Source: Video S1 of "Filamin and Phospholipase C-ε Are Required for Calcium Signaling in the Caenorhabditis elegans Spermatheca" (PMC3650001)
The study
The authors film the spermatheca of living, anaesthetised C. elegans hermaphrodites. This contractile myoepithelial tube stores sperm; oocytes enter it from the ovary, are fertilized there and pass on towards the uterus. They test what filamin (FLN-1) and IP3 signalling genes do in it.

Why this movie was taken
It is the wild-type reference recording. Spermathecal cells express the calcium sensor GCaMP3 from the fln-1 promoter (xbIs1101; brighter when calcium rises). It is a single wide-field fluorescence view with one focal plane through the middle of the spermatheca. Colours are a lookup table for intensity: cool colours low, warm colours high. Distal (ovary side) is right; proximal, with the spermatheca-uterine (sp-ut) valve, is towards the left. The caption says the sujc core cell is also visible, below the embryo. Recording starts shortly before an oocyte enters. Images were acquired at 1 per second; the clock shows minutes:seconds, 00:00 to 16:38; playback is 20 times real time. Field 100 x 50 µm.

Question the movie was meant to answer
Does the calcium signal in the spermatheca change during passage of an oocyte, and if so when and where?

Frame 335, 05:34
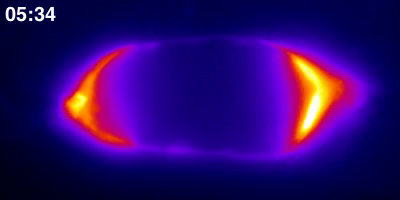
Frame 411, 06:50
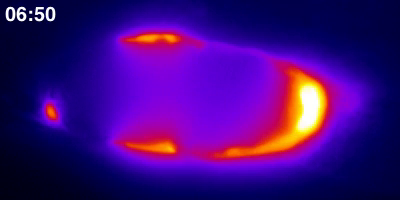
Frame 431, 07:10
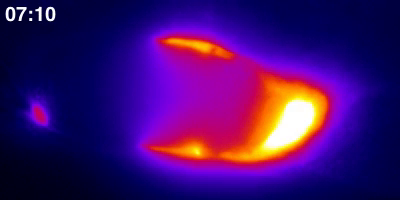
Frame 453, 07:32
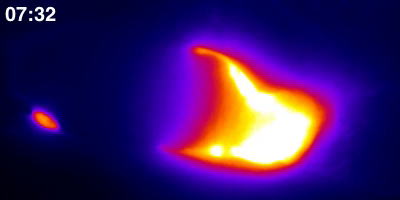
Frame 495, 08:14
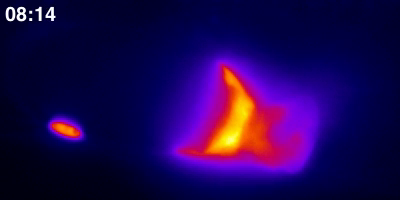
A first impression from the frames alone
The exit opens before the strongest calcium surges. Seen: the proximal wall parts at 06:04-06:08, after distal pulses have merged into sustained signal. The largest surge so far begins only after 06:24 and peaks at 06:46, and still stronger pulses come at 07:06-07:40. Inference: peak calcium does not open the valve here. Sustained moderate distal pressure or active valve relaxation may open it, and unloading or shortening of the wall may then feed back to strengthen calcium release. The usual contraction-then-exit order would become a loop.

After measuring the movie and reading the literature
Worm sperm-store valve opens before strongest calcium pulses
In the one normal worm filmed, the outlet of the sperm-storage pouch parts about 40 seconds before the first of the largest calcium pulses, which fits the known sequence in which the valve opens and the pouch then squeezes the embryo out; that opening itself strengthens the pulses is untested in normal worms and got no support from three mutant movies.

Two tests that a causal claim needs cannot be run: there is no second wild-type calcium movie, and none with the exit held shut or forced open. What follows is timing in one wild-type animal.

A fertilized worm embryo leaves the spermatheca through a valve while calcium pulses sweep the contractile bag. The first reader saw the valve region part before the strongest pulses and suggested that opening strengthens calcium.

The order is real in this animal. The proximal wall beside the core cell thins at 06:02-06:04 and has parted by about 06:08; its weakest point falls from 139 at 360 s to 57 at 384 s. Whole-field calcium climbs only after about 384 s, from peaks of at most 2.75 times baseline before opening to 3.65 at 406 s and 4.3 at 426 and 442 s. All nine trend fits underpredict these later peaks. Calcium-insensitive GFP stays flat through its own opening, so shape is not the cause.

The contrast is smaller than described. The distal cap already reached display white at 05:36, and its signal at 06:46 is only 5-17% higher, a lower limit because of clipping. Much of the rise is spread to the middle bag. The embryo space had also been pushed several micrometres towards the neck beforehand. So the largest surge did not open this valve, but earlier strong contraction may have loaded it. Yielding and active relaxation cannot be separated.

The loop finds no support elsewhere. In 0 of 3 fln-1-background movies does calcium step up when the valve gapes. In inx-12, calcium escalates without visible opening, and in Fig 5A itr-1(sa73ts) pulses grow steadily with the proximal edge retracting only at the end. All are mutants, and fln-1 lacks the proposed strain sensor, so the loop is weakened, not excluded. Against my own reading, the step above trend in the wild-type movie is unexplained by a smooth ramp.

The paper says exit is concomitant with the strongest pulses, that dilation starts at six minutes, and that each release may further activate the IP3 receptor. It claims that pulses drive constriction, not opening. Castaneda 2020, the nearest paper opened, describes valve opening followed by bag constriction, calcium peaking with exit, and a PKA-controlled valve that can open early without expulsion.

I conclude that this is most likely the ordinary transit sequence (about 75%, inferred). Only the measured interval and step, n = 1, are left as new.

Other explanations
1. Opening or unloading strengthens calcium (loop), about 12%. For: the step above trend about 40 s after parting, 1 of 1 wild-type animal. Against: same trend test in 3 fln-1-background movies gives 0 of 3 with a step; peaks in the next 95 s lie at or below trend (S4 gap taken as 450, 550 or 650 s; S7 390 or 430 s; S8 390, 430 or 470 s; highest single residual +0.9 SD). In S4 larger pulses (2.74-2.89) appear only at 832-868 s, about 3 min or more after gaping, and above 3.1 from 1156 s. These animals lack filamin, the proposed strain sensor, and gape slowly, so they weaken the loop without excluding it in wild type. kin-2(RNAi): valve opens in 100% (n = 6), often early, without productive contraction. inx-12 S3: escalation without visible opening, 1 of 1, but gap junctions are disrupted. Fig 5A, itr-1(sa73ts): peaks grow steadily from about 1.4 to 3.2 and the proximal edge in the kymogram retracts only about 540 s, at the end; its valve opening cannot be read. 2. Self-amplifying release on its own clock, independent of opening: part of the best explanation; abrupt step in Video S1 is its weak point. 3. Compaction, focus or display artefact, under 5%: flat GFP field mean; tdTomato-normalised signals reported unchanged, n = 3. 4. Peak calcium opens the valve: contradicted here for the largest surges, not for the earlier strong distal pulses.

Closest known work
Nearest: PMC7444582, Castaneda 2020 (opened, passages; figures not viewed). Same: wild-type calcium increases 'until peaking concomitantly with distal spermathecal constriction and embryo exit'; 'after a regulated period of time the sp-ut valve opens and the distal spermathecal bag constricts'; valve opening timed on traces; kin-2(RNAi) opens it early without productive contraction. Differs: no test of opening feeding back on calcium. PMC3650001 (opened): same movie, strongest pulses with exit, dilation at six minutes; no explicit order. PMC7340503, PEZO-1 2020 (opened, passages): dwell time ends at valve opening, and calcium above half maximum is scored within dwell, so substantial calcium before opening is routine. PMC12645292, GOA-1 2025 (opened, passages): exit needs bag contraction coordinated with valve relaxation. Bouffard 2019 (SPV-1) is cited there; my search did not return it and I did not read it. Left as new: only the measured interval and the size of the step in one animal.

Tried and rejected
Compaction: GFP field mean flat. Clipping: affects size, not order. Smooth continuation of the pre-opening ramp in Video S1: linear (9 variants) and exponential fits underpredict the later peaks; this goes against my simplest reading and is kept as such. Fall in proximal calcium as active relaxation: proximal signal (x<160) falls about 15% over 358-388 s, but GFP falls about 12% over 360-400 s from geometry, so it is not evidence. Gap ratio after the first fall: unreliable once the core cell fills its angle. Fig 2A as a replicate of the order: rejected, opening not readable. My earlier wording that S4's big pulses begin only after 1100 s was too late; corrected to 832-868 s.

